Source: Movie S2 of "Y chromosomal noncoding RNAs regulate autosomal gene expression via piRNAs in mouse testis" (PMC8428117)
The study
The authors compare a wild-type mouse strain, XYRIII, with XYRIIIqdel, a strain lacking about two thirds of the long arm of the Y chromosome, both on an outbred MF1 background. They study transcripts from Y-chromosome repeats, sperm proteins and sperm behaviour.

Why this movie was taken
It is the XYRIIIqdel half of a pair; Movie S1 shows wild-type sperm. Sperm from the cauda epididymis of males about 3 months old were released into warm modified Krebs Ringer medium, diluted comparably for the two strains, placed in pre-warmed covered slide chambers, and recorded by a CCD camera on a computer-aided sperm analyser set for mouse sperm. It is a single greyscale panel with bright objects on a dark background; no fluorescent marker is described. A printed clock appears to read 17:01:57 in the first frame and 17:02:04 in the last, about 7 s (the digits are blurred). No scale bar or magnification is given. The paper does not say whether the field was moved during recording.

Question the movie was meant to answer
How do sperm from XYRIIIqdel males move, if at all?

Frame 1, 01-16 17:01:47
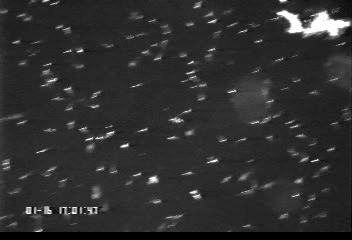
These are mature mouse sperm, each a compact head carrying paternal DNA and a long flagellum whose dynein-driven sliding of microtubules produces the beat. In other mouse work, cauda sperm are nearly quiescent until release into bicarbonate- and calcium-containing medium, which raises cAMP and starts vigorous beating, fuelled by midpiece mitochondria and by glycolysis along the tail. These sperm developed in males lacking most of Yq, whose repeats are transcribed in the testis, so the experiment asks whether that loss leaves mature sperm with defective propulsion.

For now, the sperm have dispersed well into the medium as over a hundred separate bright bodies, presumably mainly heads, since no flagella can be resolved. Some are blurred, so they lie at different depths. The large bright mass is probably clumped sperm or epididymal material.

The sperm share one striking feature: nearly all appear as short streaks tilted the same way. Independently swimming sperm should head in many directions, so this shared tilt more likely reflects fluid drift or field movement smearing every cell during exposure. One frame cannot show whether flagella are beating. The test is whether individual sperm later depart from the common motion, by turning, overtaking neighbours or yawing at the head.

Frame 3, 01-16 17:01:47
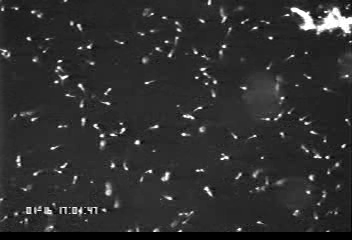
The sperm have so far been carried together rather than visibly swimming: neighbours keep nearly the same spacing while every cell, the bright clump and the blurred bodies at other depths shift by about the same small amount, then slow. Flow in a shallow chamber should carry material at different depths at different speeds, so this uniform shift favours movement of the field over fluid drift, settling the choice left open earlier.

As the smear fades, the sperm's real orientations emerge. Many now show a rounded head with a short, faint tail stub, probably the thick midpiece and proximal flagellum, since a mouse sperm tail is far longer than this. The stubs point in many directions, as expected of dispersed cells without a common heading.

No sperm clearly overtakes a neighbour or turns. The interval is too brief, however, to separate immotile sperm from slow or weakly beating ones; the steadier field now makes that test possible.

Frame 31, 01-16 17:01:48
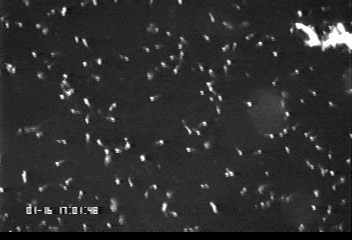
Most of these sperm are making no progress of their own. While the field is nearly steady, for much of about a second, their heads hold position and their tail stubs keep the same angle. Mouse flagella normally beat several times a second, and even a sperm stuck to the glass would usually yaw at the head as its tail beat. In these cells the dynein motors are therefore probably inactive or too weak to bend the tail visibly. Death, lack of ATP and failed activation would all look alike here.

A minority differ. One bright sperm in the lower middle of the field swings out from beside a stationary cell and moves three to four head lengths away, its body turning from side to side. Another near the top zigzags about five head lengths past a still neighbour. Beside it, and in the left half of the field, a few more sperm swing their bodies around nearly fixed heads. All these cells have working flagella, so motility is not abolished, and lack of progress alone does not mean a silent tail.

The late jump carries the sperm, clump and blurred bodies together, which supports field movement again; the tail stubs fade with it, so their loss says nothing about beating.

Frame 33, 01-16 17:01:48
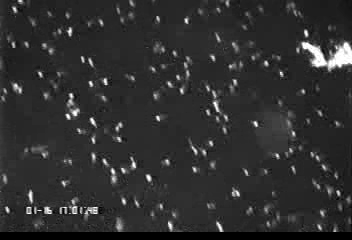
The sperm show no new swimming over this fraction of a second. Nearly all are displaced by the same distance in the same direction, along with the bright clump and the large, faint out-of-focus body, while pairs and chains of neighbouring cells keep their arrangement. Beating flagella would scatter these cells in different directions and at different speeds, so the movement is still best explained by a shift of the field, not propulsion.

The heads again look elongated along that shared path and most tail stubs have faded, so this stretch cannot reveal whether flagella are bending weakly. No sperm clearly leaves its neighbours, including the few that seemed to progress earlier. That does not show they stopped, since a swimmer's gain over so short a time could be lost in the smear. The evidence for mostly immotile sperm therefore still rests on the earlier, steadier period.

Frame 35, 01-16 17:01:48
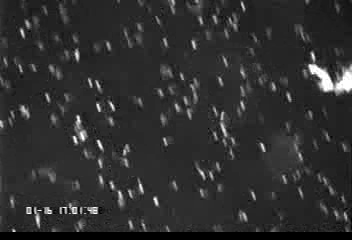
The sperm again show no detectable swimming of their own. Cells across the field, including those beside the bright clump and the blurred ones at other depths, move by nearly the same distance along one path. The shift gets faster toward the end, which fits the field being moved rather than a burst of propulsion. Pairs, short chains and the sperm next to the clump all keep their spacing, so no cell visibly swims away from its neighbours.

This is weak evidence about the motors, though. The interval is probably under a tenth of a second. In other work, vigorous mouse sperm swim at roughly 100 µm per second or more, so even an active cell would gain only about one head length, close to what the smear hides here. Dynein-driven bending of the tail and head yaw are hidden too. The earlier reading of mostly non-progressive sperm with a few swimmers stands, neither strengthened nor weakened.

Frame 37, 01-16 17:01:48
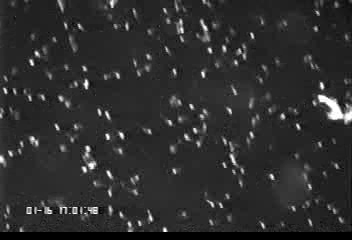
The sperm still show no detectable propulsion of their own. Isolated cells, close pairs, the sperm beside the clump and the faint out-of-focus body all shift together by several head lengths, and their mutual spacing barely changes. Independently beating flagella would make some cells gain on, or diverge from, their neighbours. The field movement therefore continues, and it is slowing slightly.

As it slows, the smear shortens and many heads look compact again, which makes positions easier to compare. Even so, no cell clearly leaves its group. This fits weak or absent flagellar force in most cells, but the interval is too short to exclude slow progress or small tail bends. The few swimmers suggested earlier cannot be picked out here, which does not mean they stopped. Fresh sperm entering at the leading edge look similarly dispersed, but they have not been visible long enough to judge their motility.

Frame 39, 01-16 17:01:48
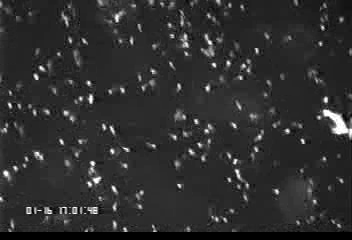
The sperm still show no propulsion of their own: heads across the field, the cell beside the clump, the clump itself and the large out-of-focus body all move by nearly the same distance, and the movement continues to slow. Close pairs and short chains keep their arrangement even as the field decelerates. Deceleration adds little evidence by itself, because a slow swimmer would gain less than a head length in so short a time.

What improves is the view of the cells. With less smear, most heads look compact, and a few again show a short extension, probably the proximal tail, lying off the shared path. This supports the earlier view that the common tilt came from motion during exposure, not from sperm aligning or swimming together. Changes in a head's outline here follow the fading smear, so they cannot be read as yawing or tail bending. Whether the flagella are silent or weakly active remains open until the field steadies.

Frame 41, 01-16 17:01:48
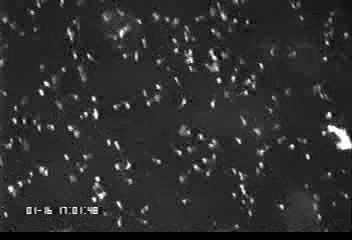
Most sperm still show no propulsion of their own, but one now stands out as probably having an active flagellum. It lies beside a rounder sperm in the lower left-centre. While both are carried along, its body swings from oblique to nearly upright, across the shared direction of motion, and it closes on its neighbour by somewhat less than a head length. Field movement or its smear should affect both cells equally, so a tail-driven yaw or turn is the better explanation. A passive tumble, or compression of so small an object, remains possible, since no bending tail is resolved.

Elsewhere, close pairs, chains and the sperm beside the clump largely keep their spacing as the shared movement continues at a nearly steady rate. If the turn is real, dynein is generating force in at least this cell without yet producing clear forward progress, so motility in this sample probably varies between cells.

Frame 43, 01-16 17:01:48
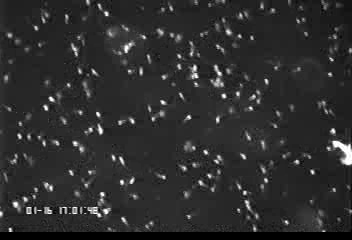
A few of these sperm probably have active flagella, although most still show no propulsion of their own. The cell in the lower left-centre pair, which looked nearly upright before, tilts one way and then leans clearly the other, while its rounder neighbour simply travels along. Such rapid swings are hard to get from slow passive tumbling, and they suit a head yawing as dynein bends the tail, strengthening the earlier reading. The pair's spacing changes by only a small fraction of a head length, so the cell makes no clear progress.

A second candidate lies toward the clump: its body turns from oblique to nearly upright and lags its neighbours by about half a head length. With no resolved tail and such small outlines, blur or compression could still mimic this.

Other groups and the clump shift together at a nearly steady rate, as before. If the turns are real, some sperm can bend their tails without converting it into directed swimming.

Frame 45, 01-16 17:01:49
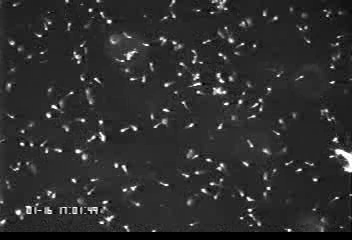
Most sperm still show no propulsion of their own, and their cell bodies are now clear enough to judge. Sperm and clump shift together, mostly at first, and then the movement slows sharply. As the smear fades, many heads again show a short tail stub, and these point in many directions, as expected of dispersed cells without a common heading. Most neighbours keep their spacing. The cells therefore probably lack strong dynein-driven bending, although most of each flagellum is invisible and so little time has passed that a slow beat would not show.

Two cells go on turning. The one in the lower left-centre pair swings from leaning through upright to nearly horizontal, while its rounder neighbour stays in place beside it. One softly focused sperm between the centre and the clump swings from nearly upright to oblique and shifts slightly against its neighbours. Many outlines change tilt just from losing the smear, so this short stretch alone would be weak evidence. Repeated swings in both directions by the same cells, though, suit heads yawing as their tails bend.

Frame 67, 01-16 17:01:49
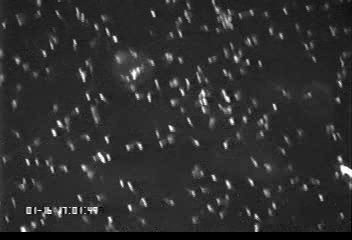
The sample now clearly separates into three kinds of sperm, because the field stays steady for most of this interval. Most sperm hold position and tail angle. Their tails show further back than before and keep the same line, so the motors in these cells are probably silent or very weak.

Several sperm beat without clear advance: the cell in the lower left-centre pair keeps rocking, and two softly focused sperm between the centre and the clump swing repeatedly from oblique to upright and over to the other side, each around nearly the same point. Dynein is probably bending their tails, but the heads may be stuck, or the beat too weak or uneven to drive them forward.

Two softly focused sperm near the centre swim, each travelling about four head lengths in 0.6 s past stationary neighbours while their bodies change tilt. That is perhaps 50–60 µm/s if a head is 8 µm long. Other blurred sperm stay put, which argues against drift at that depth.

The final shift carries all the cells together, so it is field movement again.

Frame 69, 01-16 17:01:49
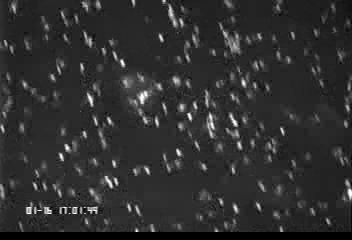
The sperm show no detectable swimming of their own over this brief interval. Well-focused heads, blurred cells at other depths and the bright clump all move by nearly the same distance along one path at an almost steady rate. Pairs and chains, including the tight column of sperm near the centre, keep their spacing, so this remains field movement rather than flagellar thrust.

Most bodies again look elongated along that path, and the tail stubs are largely lost in the smear. The slight changes in outline within the central groups are no larger than blur and compression could produce, so they are not evidence of dynein-driven yawing. The softly focused swimmers and the cell that rocked in place cannot be judged here. They may still be beating, since a swimmer would gain only a fraction of a head length to about one head length in this time. The earlier three-way split of still, beating-in-place and swimming sperm therefore stands untested.

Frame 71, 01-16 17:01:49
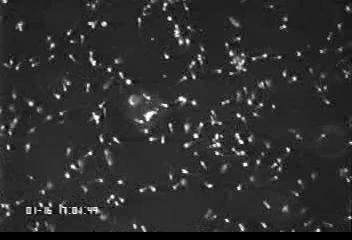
The sperm still show no clear swimming of their own, but as the shared movement slows and the smear fades, their true arrangement becomes visible. Nearly every cell, the clump and the blurred bodies shift equally, and the softly focused sperm near the centre keep step to within a fraction of a head length.

Compact heads reappear with short tail stubs pointing in many directions, so these cells have no common heading. The smeared patch in the upper right resolves into a loose group of about ten sperm, perhaps agglutinated or held by epididymal material. The "tight column" near the centre also proves to be several sperm with differently angled bodies, so its apparently fixed spacing in my last note was weak evidence.

Changes in outline here follow the loss of smear, so they say nothing about dynein-driven bending. The split into still, rocking and swimming cells can be retested if the field now stays steady.

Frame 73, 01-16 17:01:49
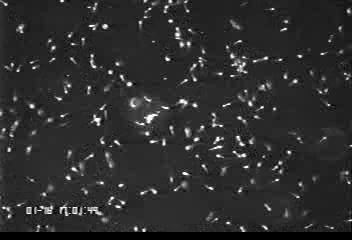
Most of these sperm still look inactive, and the proximal part of the flagellum is now clear enough to compare. After a last small shared shift the field almost stops, and many cells show a straight tail pointing back from a compact head. In the steady part, nearly all heads hold position and these tails keep their angle, including those in the loose group at upper right, which keeps its arrangement. This fits little dynein-driven bending, but the window is probably shorter than one beat cycle, so it cannot exclude a slow or paused beat.

One softly focused sperm right of centre differs: once the field is nearly still, its body swings from upright to oblique while its neighbours keep their angles. Fading smear cannot easily explain that, so a tail-driven yaw is likely, though a roll or blur in so faint a cell remains possible. It makes no clear progress. No sperm visibly swims away from its neighbours.

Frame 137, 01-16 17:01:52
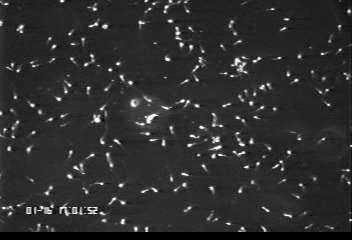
Most of these sperm are not beating detectably, and the field now stays steady for more than two seconds, enough for several normal beat cycles. Across the field, heads hold position and proximal tails keep their angle. The original bright clump has left the field; to the left of a second, smaller clump, one sperm's long, gently curved flagellum is visible and keeps its shape throughout, so weak or absent dynein-driven bending no longer rests on head position alone. The tail could be intact but unactivated, or the cell dead.

One softly focused sperm below and right of centre is a real swimmer. It travels steadily toward the lower edge past stationary neighbours, covering about fifteen head lengths as its body changes tilt. This is probably the cell last described as making no clear progress, which was simply watched too briefly. At roughly 60 µm/s if the head is 8 µm, it matches the mean forward progress of about 60 µm/s reported for free-swimming mouse sperm (PMC4354980), so at least one cell makes near-normal headway. Another sperm right of the clump swims about ten head lengths on a curved path into a nearby group, where it becomes hard to follow.

A few others swing their bodies in place, so their tails probably beat without producing progress. The focus changes midway, so swollen or ringed heads are not cellular changes.

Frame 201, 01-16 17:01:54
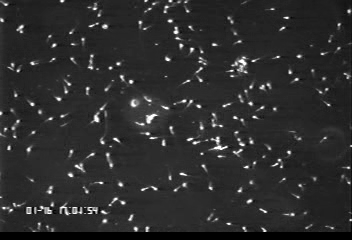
Most of these sperm still show no beating. With the field steady for about two seconds, most heads and proximal tails stay put, and the sperm left of the clump keeps the same curved flagellum.

Two cells, however, propel themselves well. The softly focused swimmer holds its straight course and leaves across the lower edge at an unchanged speed of roughly 60 µm/s (8 µm head), so its tail beats regularly. Another sperm then enters from the lower edge, right of centre, and zigzags about eight head lengths inward past stationary cells, its body swinging from side to side: perhaps 60 µm/s along the path and 50 µm/s net.

Other active cells turn more than they travel. Between the clump and the crowded group to its right, one sperm swings from oblique to upright, over to the other side, and upright again around nearly the same place; another near the right side also rocks. Dynein must be bending their tails, but the heads may be stuck or the thrust poorly directed. A few creep only two or three head lengths while turning, including one near the lower edge, below and left of the clump, and two in the upper right half.

In the loose upper-right group, heads shift against one another, so some members probably beat while held.

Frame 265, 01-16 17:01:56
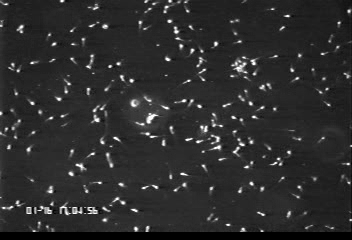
Most of these sperm still show no beating over about two more steady seconds, and the flagellum left of the clump keeps its curve. Among the active cells, bending increasingly turns the head instead of driving it forward.

The best example is the zigzag sperm that had come in from the lower edge, now in the lower half, right of centre. It ends only about five head lengths further on, having veered and circled past stationary neighbours while its body swings from side to side. Its path speed falls little, to perhaps 50 µm/s if the head is 8 µm, but its net progress drops to about 20 µm/s. The dynein keeps working, then, and what is lost is direction. To its left, another sperm swings from upright to nearly horizontal and back around a fixed head, as a cell stuck to the glass would.

In the crowded group right of the clump, one sperm works free and creeps about three head lengths until it lies beside the persistent rocker. Members of the loose upper-right group also shift outward, supporting active but trapped tails. Weak force, poor coordination or adhesion could each explain this; the unseen distal tails leave it open.

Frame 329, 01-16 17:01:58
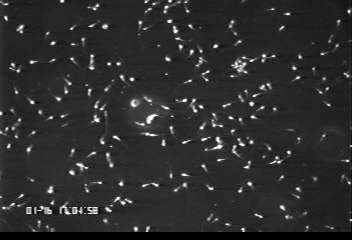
Most of these sperm remain still through about two more steady seconds, and the flagellum left of the clump keeps its curve. Among the active ones, attachment is only part of what limits them.

The zigzag sperm right of centre travels furthest: it heads back toward the lower right and gains about seven head lengths, near 30 µm/s net if the head is 8 µm, with its body swinging about 2.5 times a second. Flagella of mouse sperm in bicarbonate medium were measured beating at about 9 per second (PMC4354980), so its beat may be slow, or each swing may span several beats.

The lower edge of the loose upper-right group sheds one sperm, which moves about five head lengths away, mostly early on, then swings sideways and slows. On the group's right side, two others creep three or four head lengths until they meet. The earlier reading of trapped cells was therefore too strong: contact holds some only temporarily, as other work on mouse sperm also found (PMC4354980).

Of the pair side by side right of the clump, one now swims about five head lengths up to a neighbouring pair, at perhaps 20 µm/s, its body swinging from oblique to upright. Adhesion alone cannot explain such slowness in open medium; weak or poorly directed beating probably contributes. Its companion changes tilt but stays in place, as does a sperm nearer the right edge.

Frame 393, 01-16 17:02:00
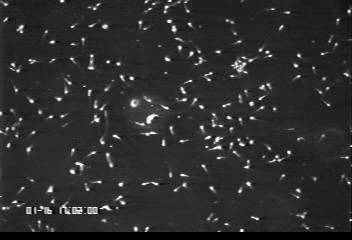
Most of these sperm still do not beat detectably over about two steady seconds, and the flagellum left of the clump keeps its curve. In the active cells, dynein keeps working, but the force still yields mostly turning and slow travel.

The swimmer that had just joined the small group right of the clump works past its neighbours and moves on about six head lengths up and away, its body swinging between oblique and upright. The cells it passed are still in their places, so it is the same sperm. That is about 20–25 µm/s if the head is 8 µm. Contact does not hold it, and its slowness persists in open medium, so weak or poorly coordinated bending remains likely. In the lower left, another sperm squeezes past neighbours and gains about six head lengths. The zigzag sperm reaches a rocking cell near the lower right and can no longer be told from it.

Near the right edge, one sperm gives the clearest view of a working tail: the head stays put while the visible, curved part of the tail bends and sweeps about half a turn around it. Tethered mouse sperm are known to spin like this around the attached head (PMC4354980). The rocker below the swimmer likewise swings from oblique to horizontal, stays there for much of the interval, then turns upright without leaving its place.

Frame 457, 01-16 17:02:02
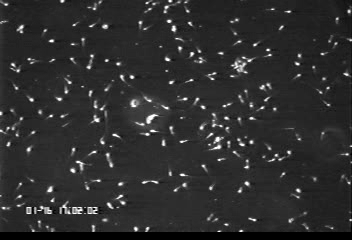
Most of these sperm remain still over about two more steady seconds, and the flagellum left of the clump keeps its curve. The active cells keep spending much of their effort on turning.

The sperm that had worked out of the small group right of the clump moves about four more head lengths up and left past a stationary neighbour. Its body swings from oblique to horizontal, to upright and back toward horizontal. That is perhaps 15 µm/s net if the head is 8 µm. Such slow progress in open medium again points to the beat itself, not contact. Hyperactivated mouse sperm also turn widely, but usually with vigorous, high-amplitude bends, so weak or uneven dynein activity seems likelier. In the lower left, the sperm that had squeezed past its neighbours curves around a stationary cell and travels about six head lengths toward the lower edge, also swinging as it goes.

The rocker in the crowded group tips to horizontal and then back to upright around the same place. One sperm above it, in a tight trio, also changes tilt in place, probably by beating while held. Another beside the loose upper-right group creeps about two head lengths away.

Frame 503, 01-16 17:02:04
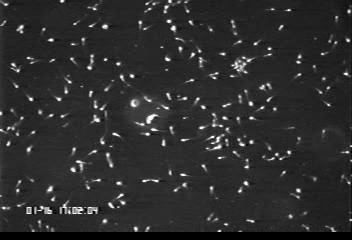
Most of these sperm stay still to the end, and the flagellum left of the clump keeps its curve. The swimmer above and right of the clump now reverses its course: after its long upward run it turns and moves about four head lengths back down past stationary neighbours, its body swinging repeatedly between horizontal and upright. That is perhaps 15–20 µm/s net if the head is 8 µm. A turn by one cell among unmoving neighbours rules out drift; its dynein-driven tail is propelling it. In other work, occasional rolling of the sperm abruptly changes its heading (PMC4354980), which could explain such a reversal, though rolling is not resolved here.

Near the top, one new sperm enters the field and zigzags inward about seven head lengths in a little over a second, at perhaps 40–50 µm/s, among the faster cells seen.

The persistent rocker settles from oblique to nearly horizontal. The tight trio above turns into an upright arrangement, and bodies in the crowded group shift and re-angle, probably through beating while held.

Motility is therefore present but rare, usually slow and poorly directed in this sample. Yq loss may underlie this, but the wild-type movie is needed to judge it, and motor, energy, activation and viability defects remain indistinguishable.

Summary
Mouse sperm swim when dynein slides flagellar microtubules, powered by ATP and switched on by bicarbonate- and calcium-driven cAMP. From 17:01:47 to 17:01:49 the whole field was moved three times, with still pauses between; in the pauses most sperm held position while a few rocked or swam.

From the end of 17:01:49 the field was fixed. Of about 240 bodies in view, only about 11–16 were visibly swinging or swimming in any second and a half, roughly one in fifteen to twenty. The rest kept their tail angle, including one beside the smaller clump whose curved flagellum never changed. Assuming an 8 µm head, the best swimmers made about 60 µm/s on a straight course, near 17:01:52; others zigzagged at about 50 µm/s along the path but made 15–30 µm/s net.

Over twelve seconds, just over half of the sperm that could be followed stayed fixed to within a fraction of a head. About a third slid smoothly by about one head length in seven seconds, with neighbours tending to go the same way and no swinging. This is most likely passive drift of unattached, unbeating sperm, so displacement between early and late frames overstates motility. The clock spans about 17 s.

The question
XYRIIIqdel sperm do move, but most show no detectable beating, and the active few mainly turn in place or advance on winding paths; one or two swim straight. The frames from 17:01:50 to 17:02:04 show this best. The collective shifts from 17:01:47 to 17:01:49 are not swimming.

The wild-type movie supports a difference. In a field about twice as crowded, 6–25 tracked heads at a time moved more than a head length in half a second, against 2–4 here, and the fastest tracked were about 1.2–1.4 times as fast. Many wild-type cells also stayed put, and each movie is one sample, so the cause cannot be fixed from the pair. Distal tails are unresolved and there is no scale bar, so dead, unactivated, energy-starved and motor-defective cells cannot be separated.

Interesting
1. Active sperm lose direction more than speed: one zigzag cell kept 20–27 head-widths-scale steps of path per few seconds while its net progress fell by more than half, and another reversed course by itself. In other work, non-rolling mouse sperm circle, sparse rolling redirects them, and tethered ones spin around the head (PMC4354980). I am sure of the turning, unsure of its cause. High-speed imaging of whole flagella in non-adhesive chambers would separate these; adding ATP to demembranated sperm would test the motor itself.

2. Still and active sperm share one medium. This could reflect viability or activation, or a difference between X- and Y-bearing sperm: in XYRIIIqdel males on the same MF1 background, Y-bearing sperm were less motile than X-bearing ones and more distorted (PMC6839398). Whether that explains the mixture here is a guess; so few cells move that it cannot be the whole answer. Viability dye, a cAMP analogue, and X/Y FISH on motility-sorted sperm would test these.

3. Sperm collect in loose groups, and single cells leave them, as near 17:01:58, or pass through small groups without being held. Surface proteins may make contacts weakly sticky, or residual epididymal material may hold them. Release is clear, its cause unknown. Washing sperm and comparing cluster frequency and release times between strains would help.

